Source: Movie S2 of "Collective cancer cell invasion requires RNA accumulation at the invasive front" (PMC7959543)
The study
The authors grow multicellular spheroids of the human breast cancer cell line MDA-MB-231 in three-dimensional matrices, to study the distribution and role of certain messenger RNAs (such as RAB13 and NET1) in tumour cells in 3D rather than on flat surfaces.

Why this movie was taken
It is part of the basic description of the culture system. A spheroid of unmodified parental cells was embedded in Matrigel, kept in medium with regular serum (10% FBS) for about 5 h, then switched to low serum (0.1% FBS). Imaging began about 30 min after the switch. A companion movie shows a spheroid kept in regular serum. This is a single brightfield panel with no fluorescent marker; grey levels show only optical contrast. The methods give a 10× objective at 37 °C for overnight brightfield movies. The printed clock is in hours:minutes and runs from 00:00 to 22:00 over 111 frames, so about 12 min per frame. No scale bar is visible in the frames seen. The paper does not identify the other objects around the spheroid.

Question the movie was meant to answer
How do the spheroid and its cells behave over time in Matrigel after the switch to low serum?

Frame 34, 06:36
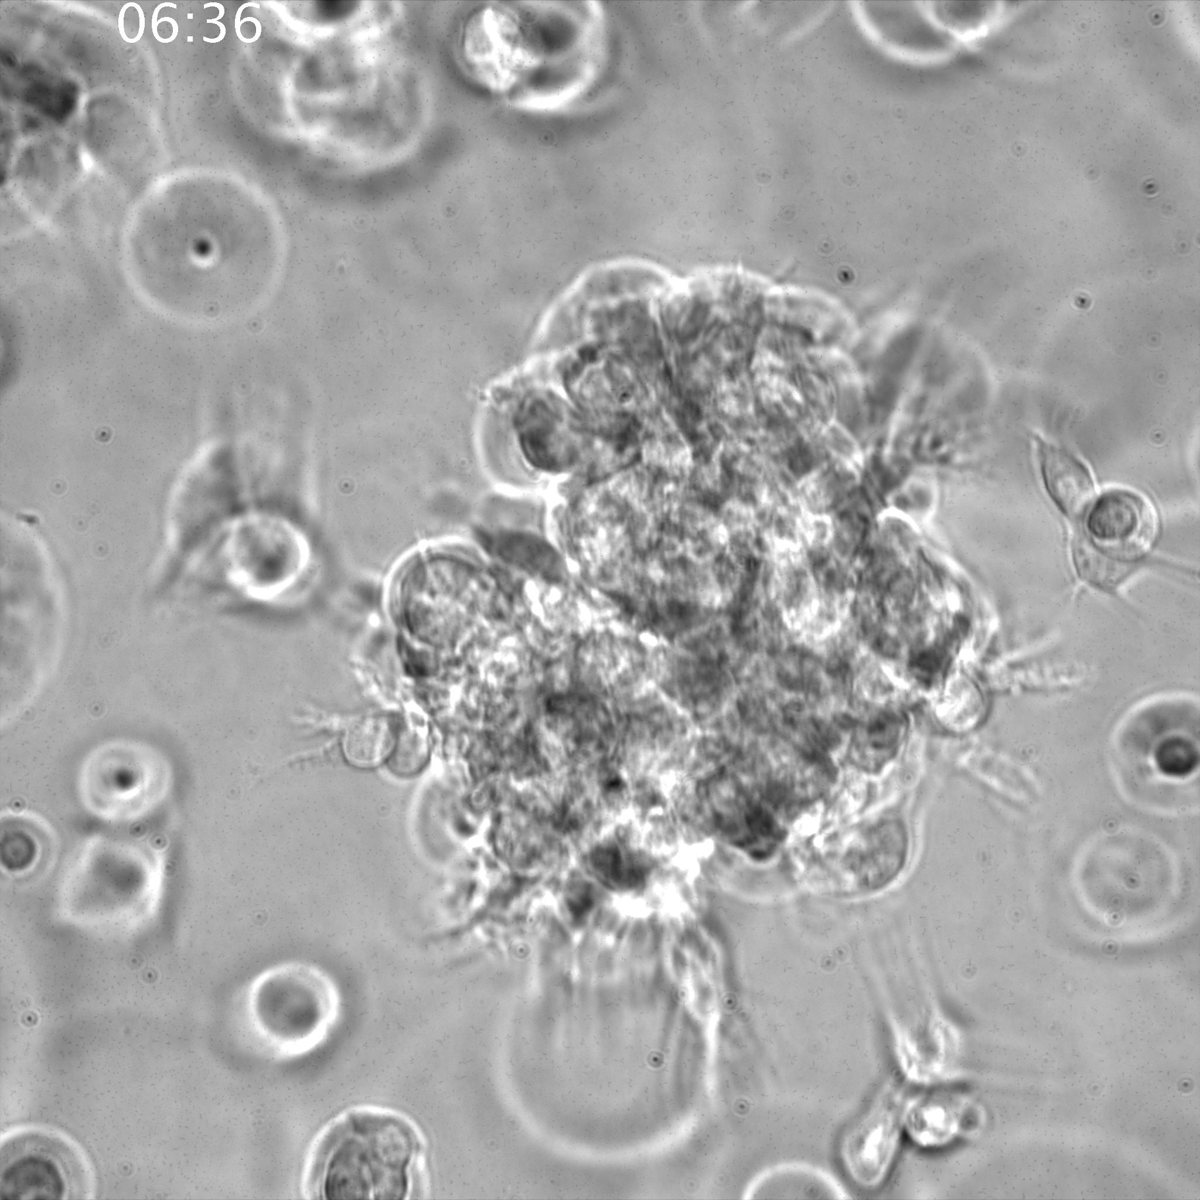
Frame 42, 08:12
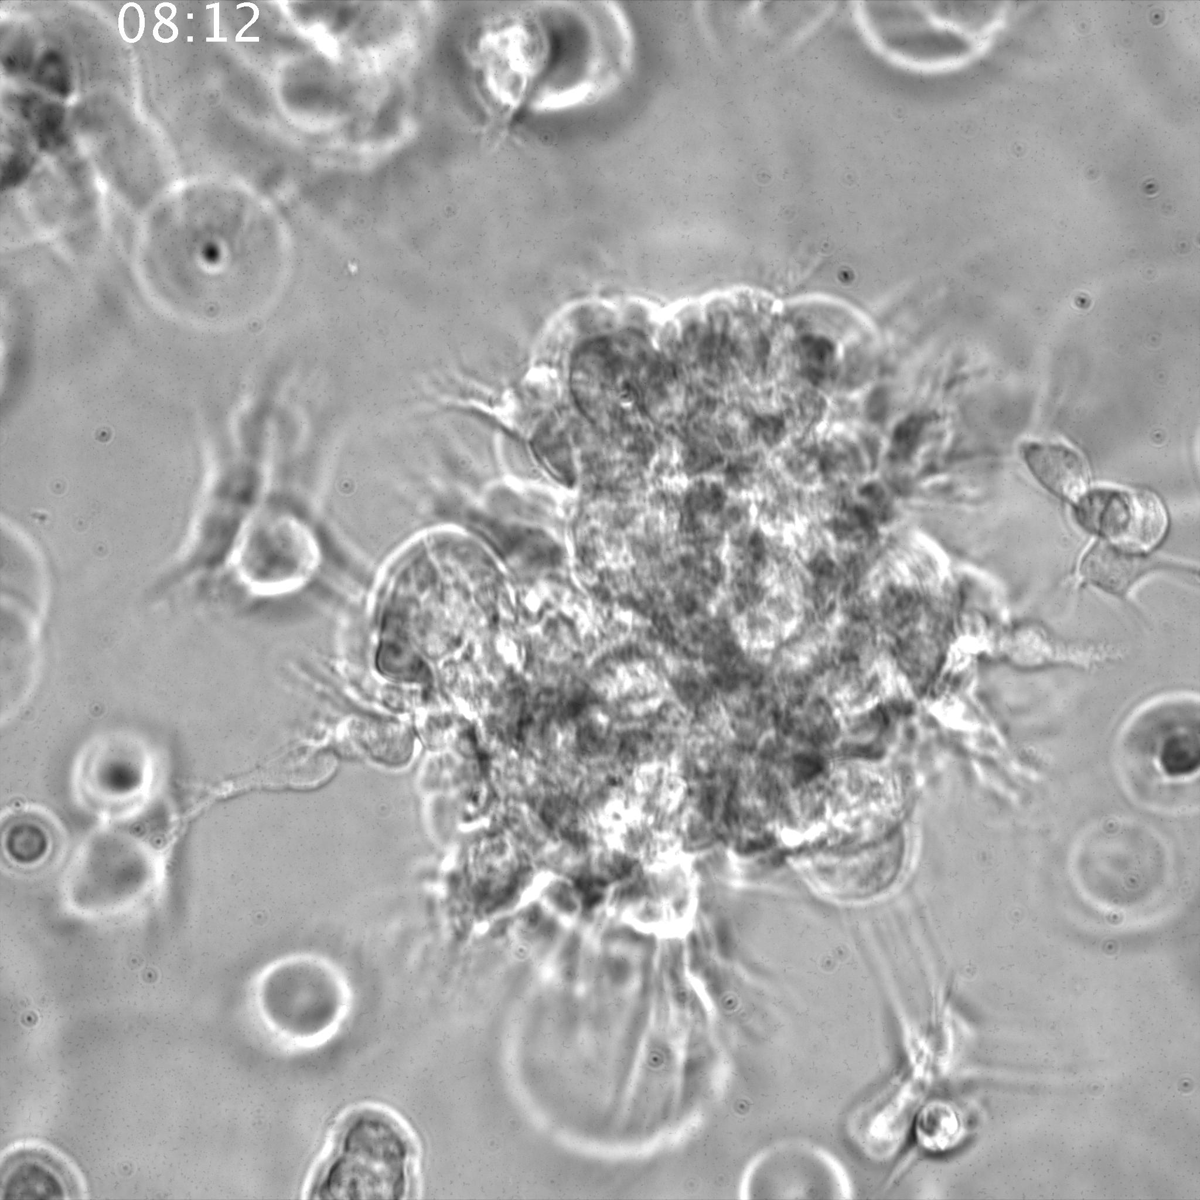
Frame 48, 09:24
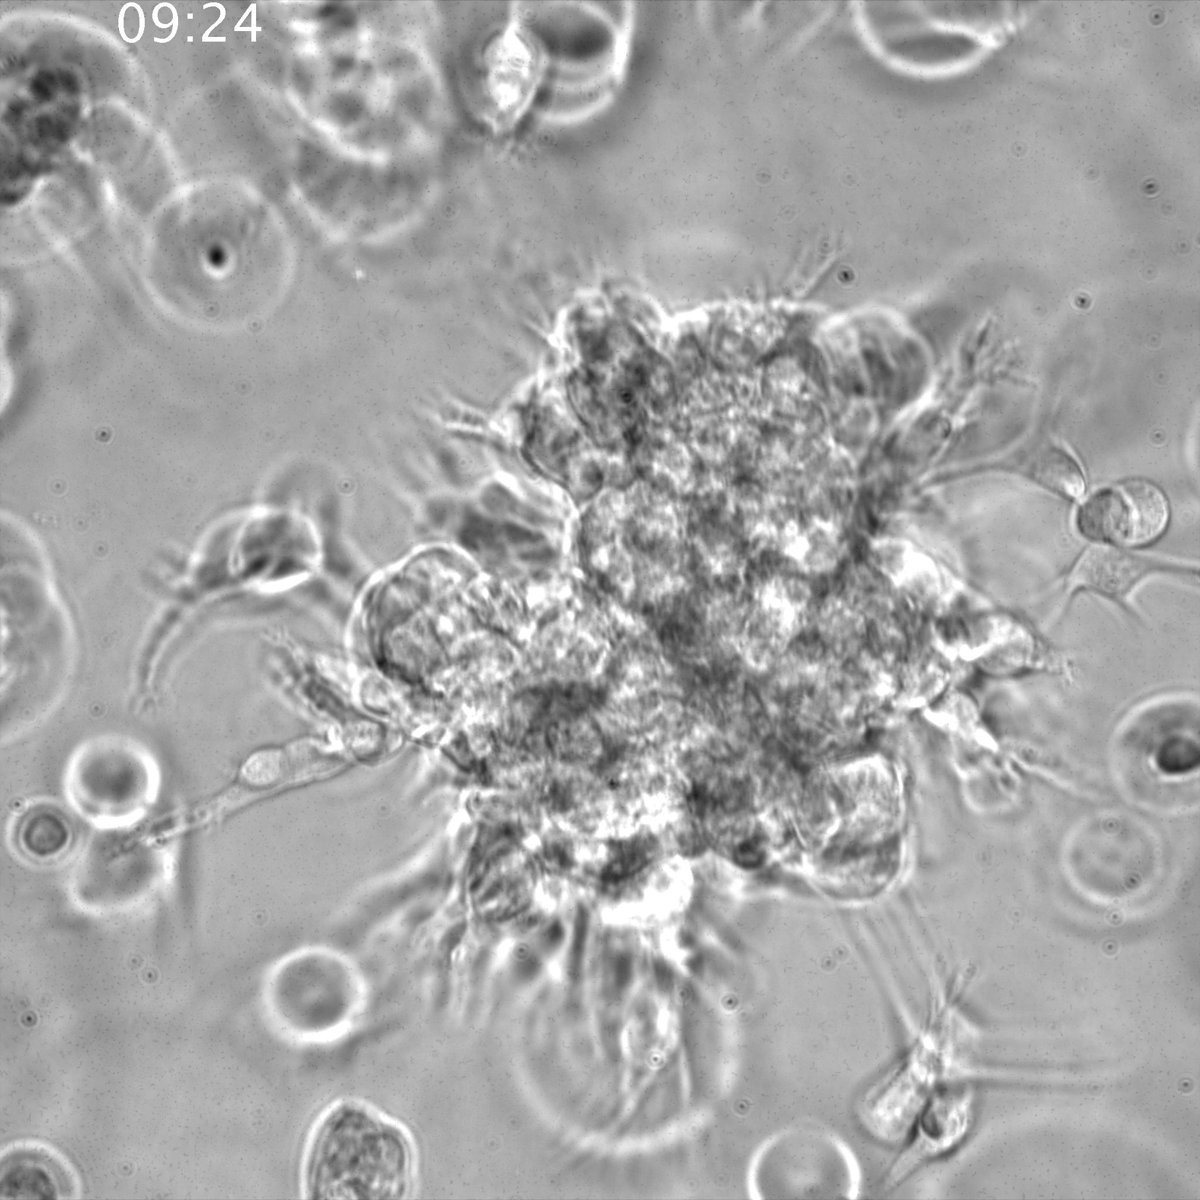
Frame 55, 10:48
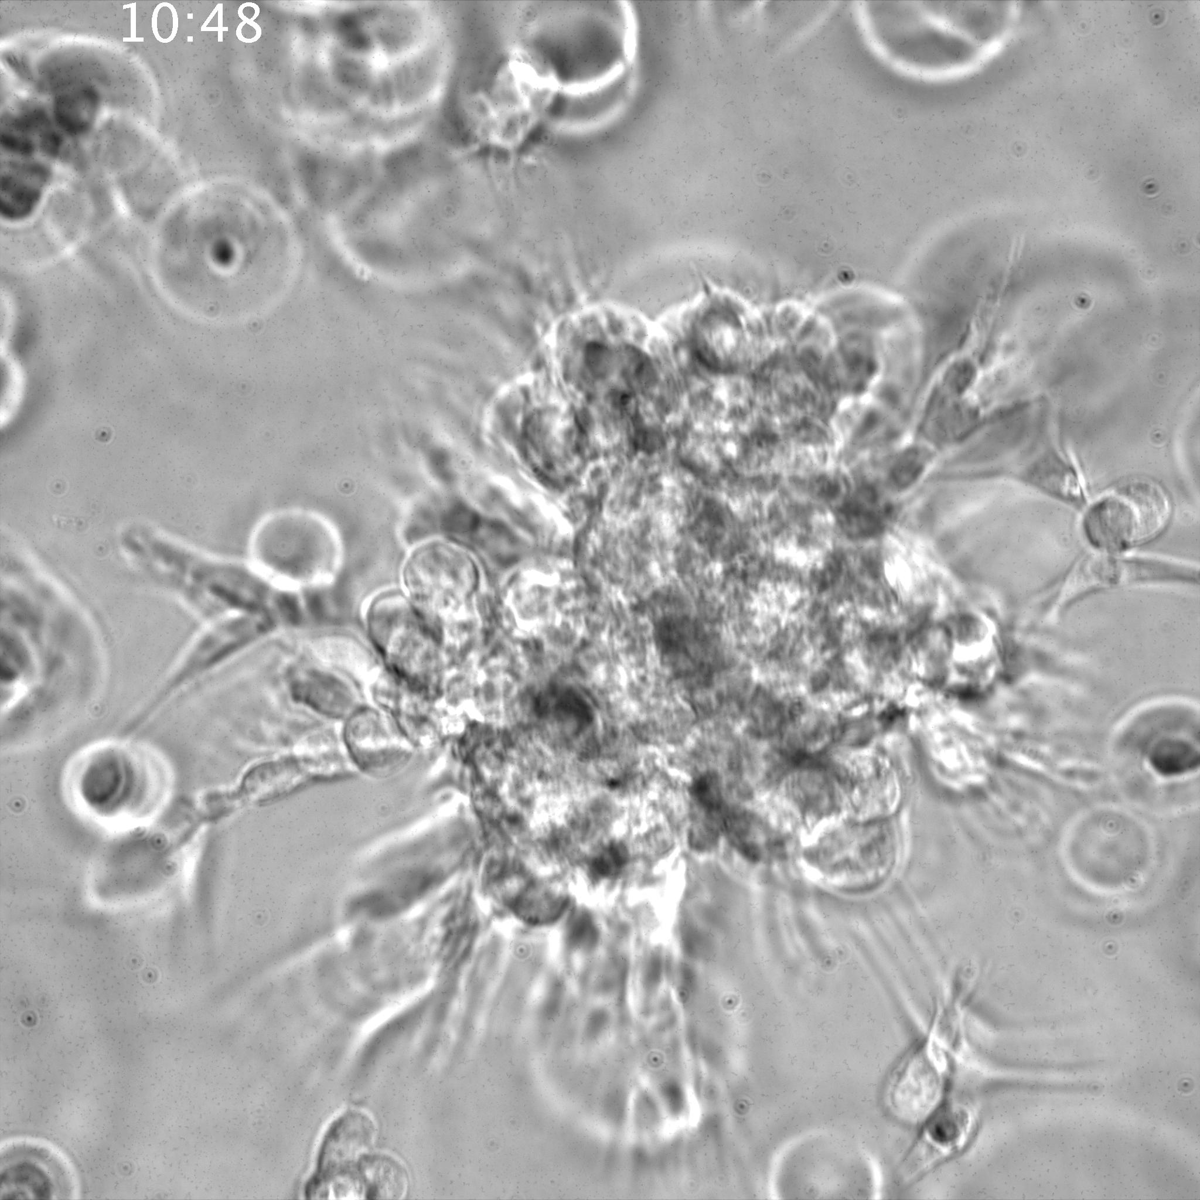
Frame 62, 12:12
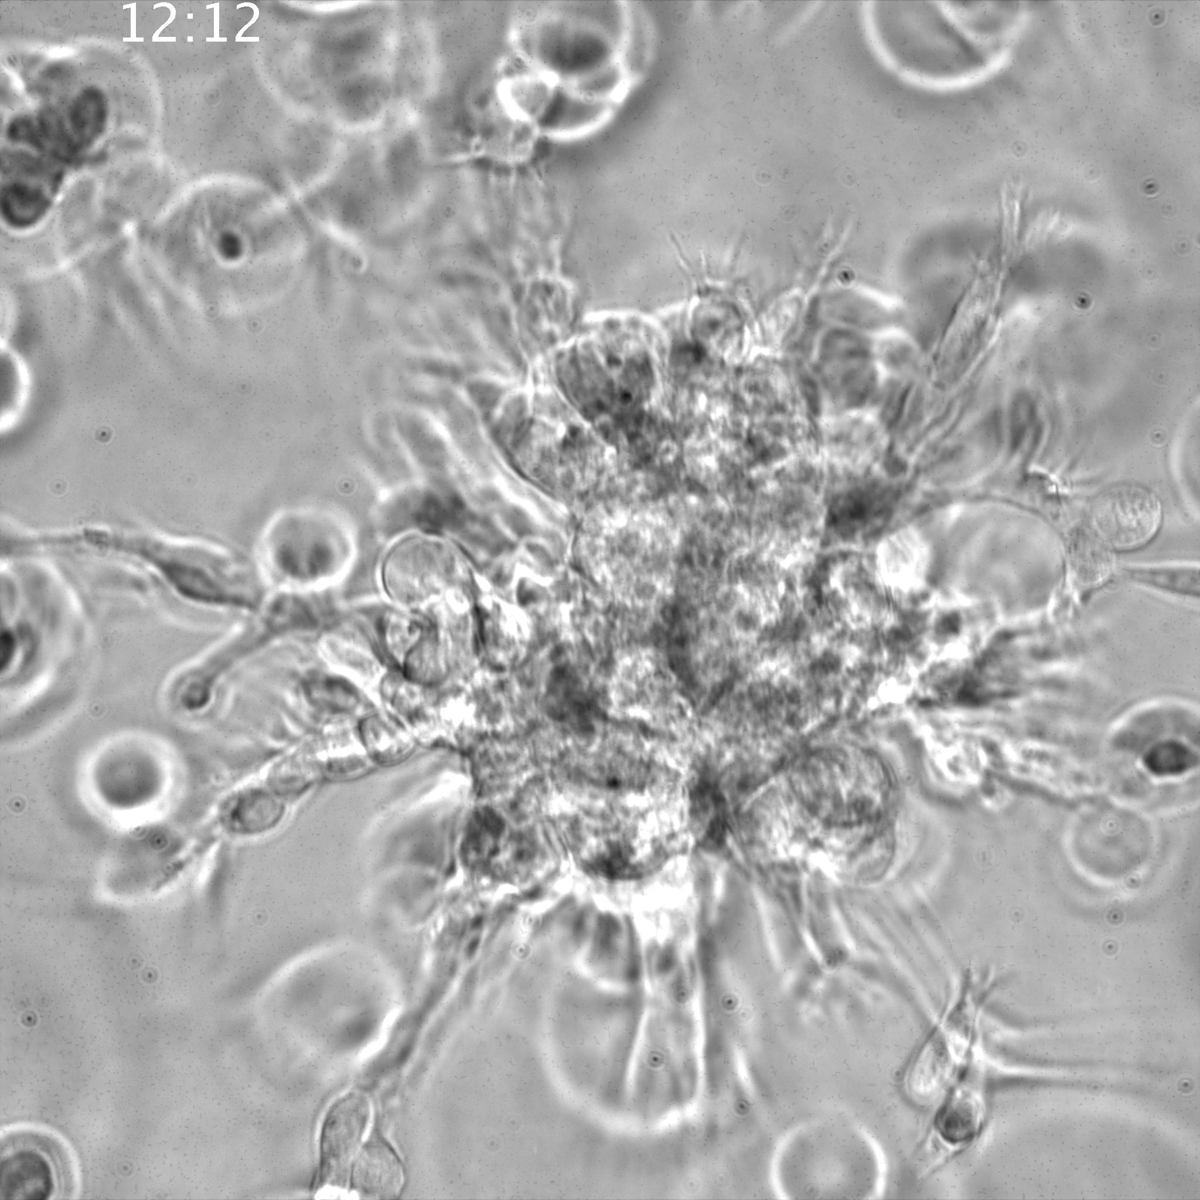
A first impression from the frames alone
Strands seem to end on neighbouring cells, as if spheroid and outsiders grow toward each other. Seen: the side lobe's long process reaches the neighbouring pair by about frame 41. The lower-edge strand reaches a small cluster by about frames 60-62, and a chain spans to the cluster above by frame 67. A process on the opposite flank reaches a round neighbour near frame 67, and the bottom strand meets a pear-shaped and a round neighbour near frame 99. Inference: that is a large share of the major strands, so direction may be set by mutual mechanical signalling through strained Matrigel or by secreted cues. Chance is a serious alternative because neighbours surround the mass, and one focal plane cannot prove contact.

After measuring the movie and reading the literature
Tumour strands meet neighbours, but no aiming detected
In one breast cancer spheroid, 5 of 7 examined encounters between strands and nearby cells look like real meetings, but strand directions match neighbour positions no better than chance and no listed neighbour is shown to be a lasting endpoint.

After serum withdrawal this MDA-MB-231 spheroid grows a star of strands among many other rounded cells. The first reader saw strands ending on those cells and wondered whether both sides grow toward each other. Contact itself cannot be proved in one brightfield plane, and everything here except where stated comes from one spheroid.

Of seven encounters examined, five look like meetings and two are clearly two-sided. A spheroid fan and a neighbouring pair link at frames 42-46, become taut, and the pair is drawn in. Above, protrusions from both sides overlap at frames 62-67 and later separate. The lower strand reaches a cluster that then moves up it, the bottom trio merges into a strand that continues outward, and a small round cell on the left is reeled in. That last process partly belongs to outside material which joins the large left strand. Two encounters are passes at another focus. None of the five the reader named is shown as a lasting endpoint.

Strand directions show no detectable aim. Tips lie 17.0° from the nearest nearer-focus neighbour at frame 62 and 15.1° at frame 89, against 16.4° after rotation. One of four reverse tests gave an uncorrected p=0.04, not repeated at frame 89. Power is only 31% if half the neighbours are targeted, so partial aiming stays possible. Neighbours' protrusions point toward the spheroid in 8 of 18 cases. S3 forms a similar star without clear neighbours, though its display could hide some; in S5 many strands end in open gel.

Neighbours also come closer. After drift removal 11 of 12 tracked objects have moved inward by frame 83, with 13.8% convergence. Pull on the gel is a possible cause but untested, and active migration is not excluded. Against a special link to invasion, 2 of 3 neighbours in the normal-serum movie also end nearer the spheroid. Against pure chance, one cell moved at 6.6 µm/h, neighbours at 1.7-3.7, before a process visibly reached it.

Fig. 1A prints this field without comment on the neighbours, and the passages read say nothing of them. The nearest known work, PMC4366230, already describes opposing probes, contracting cables and random probing in Matrigel. What remains is an early version between a spheroid and small outside cells. Two-colour z-stacks would test contact and origin; bead-loaded gel would test traction.

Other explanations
Mutual guidance of most strands by strained gel or secreted cues: about 5%. Against: angles at chance and 8 of 18 neighbour protrusions toward the spheroid, p=0.22. Its decisive test, passive and contractile targets, cannot be run.

Local attraction over the last tens of µm in a few strands: about 20%. For: right pair, upper chain and reeled-in cell, 3 of 7 encounters. Against: unseen filopodia, convergence and chance overlap could give the same; one spheroid.

Projection overlap only, no contacts: about 5%. Fits 2 of 7 encounters. Against: in-focus tethers followed by pull-in.

Stage drift as cause of convergence: disfavoured. Translation is fitted out; shuffling displacement vectors gives p=0.0004 at f62. Optical dust stays fixed, which excludes a shifted display but not stage motion. Gel pull and active inward migration are not separated.

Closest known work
Nearest: PMC4366230 (opened by passages). Tumorigenic aggregates in Matrigel extend probe cells; opposing cells touch end to end, form cables that contract and pull aggregates together, while other probes extend at random, including where there is no aggregate. Same: two-sided meeting, pull-in, random background. Differs: after 100 h, aggregate to aggregate, other lines in the detailed cases. Left as new: the same kind of event within about 8-14 h of low serum, between one MDA-MB-231 spheroid and small outside cells or clusters.

PMC6590889 (opened by passages): MDA-MB-231 aggregate and coalesce in Matrigel, accelerated by fibroblasts. No strand capture in the passages read.

PMC13768457 (opened by passages): MDA-MB-231 spheroids pull matrix landmarks inward beyond 500 µm at about 2.9 µm/h in Invasion Matrix; protrusions retract and merge. Published after the source paper.

PMC2711623 (abstract opening only): cells in strain-stiffening fibrin respond to neighbours hundreds of µm away; different gel.

PMC10605924 (abstract opening only): long protrusions through basement membrane; not neighbour contact.

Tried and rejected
Rotation tests, both directions: null except one uncorrected p=0.04. Outsiders' protrusion bias: not significant. First tracking of the small round cell was mis-seeded; the corrected one fails after f51. Tracks H (lowest match 0.34), E, J and K are less reliable; J runs outward at f62 and f83. My earlier reading that S1 neighbours drift in mixed directions was too generous: 2 of 3 end nearer the spheroid. Those S1 tracks were not checked by overlay. Tips, process vectors and several neighbour positions were marked by hand by one unblinded reader. Searches covered openly licensed papers only.

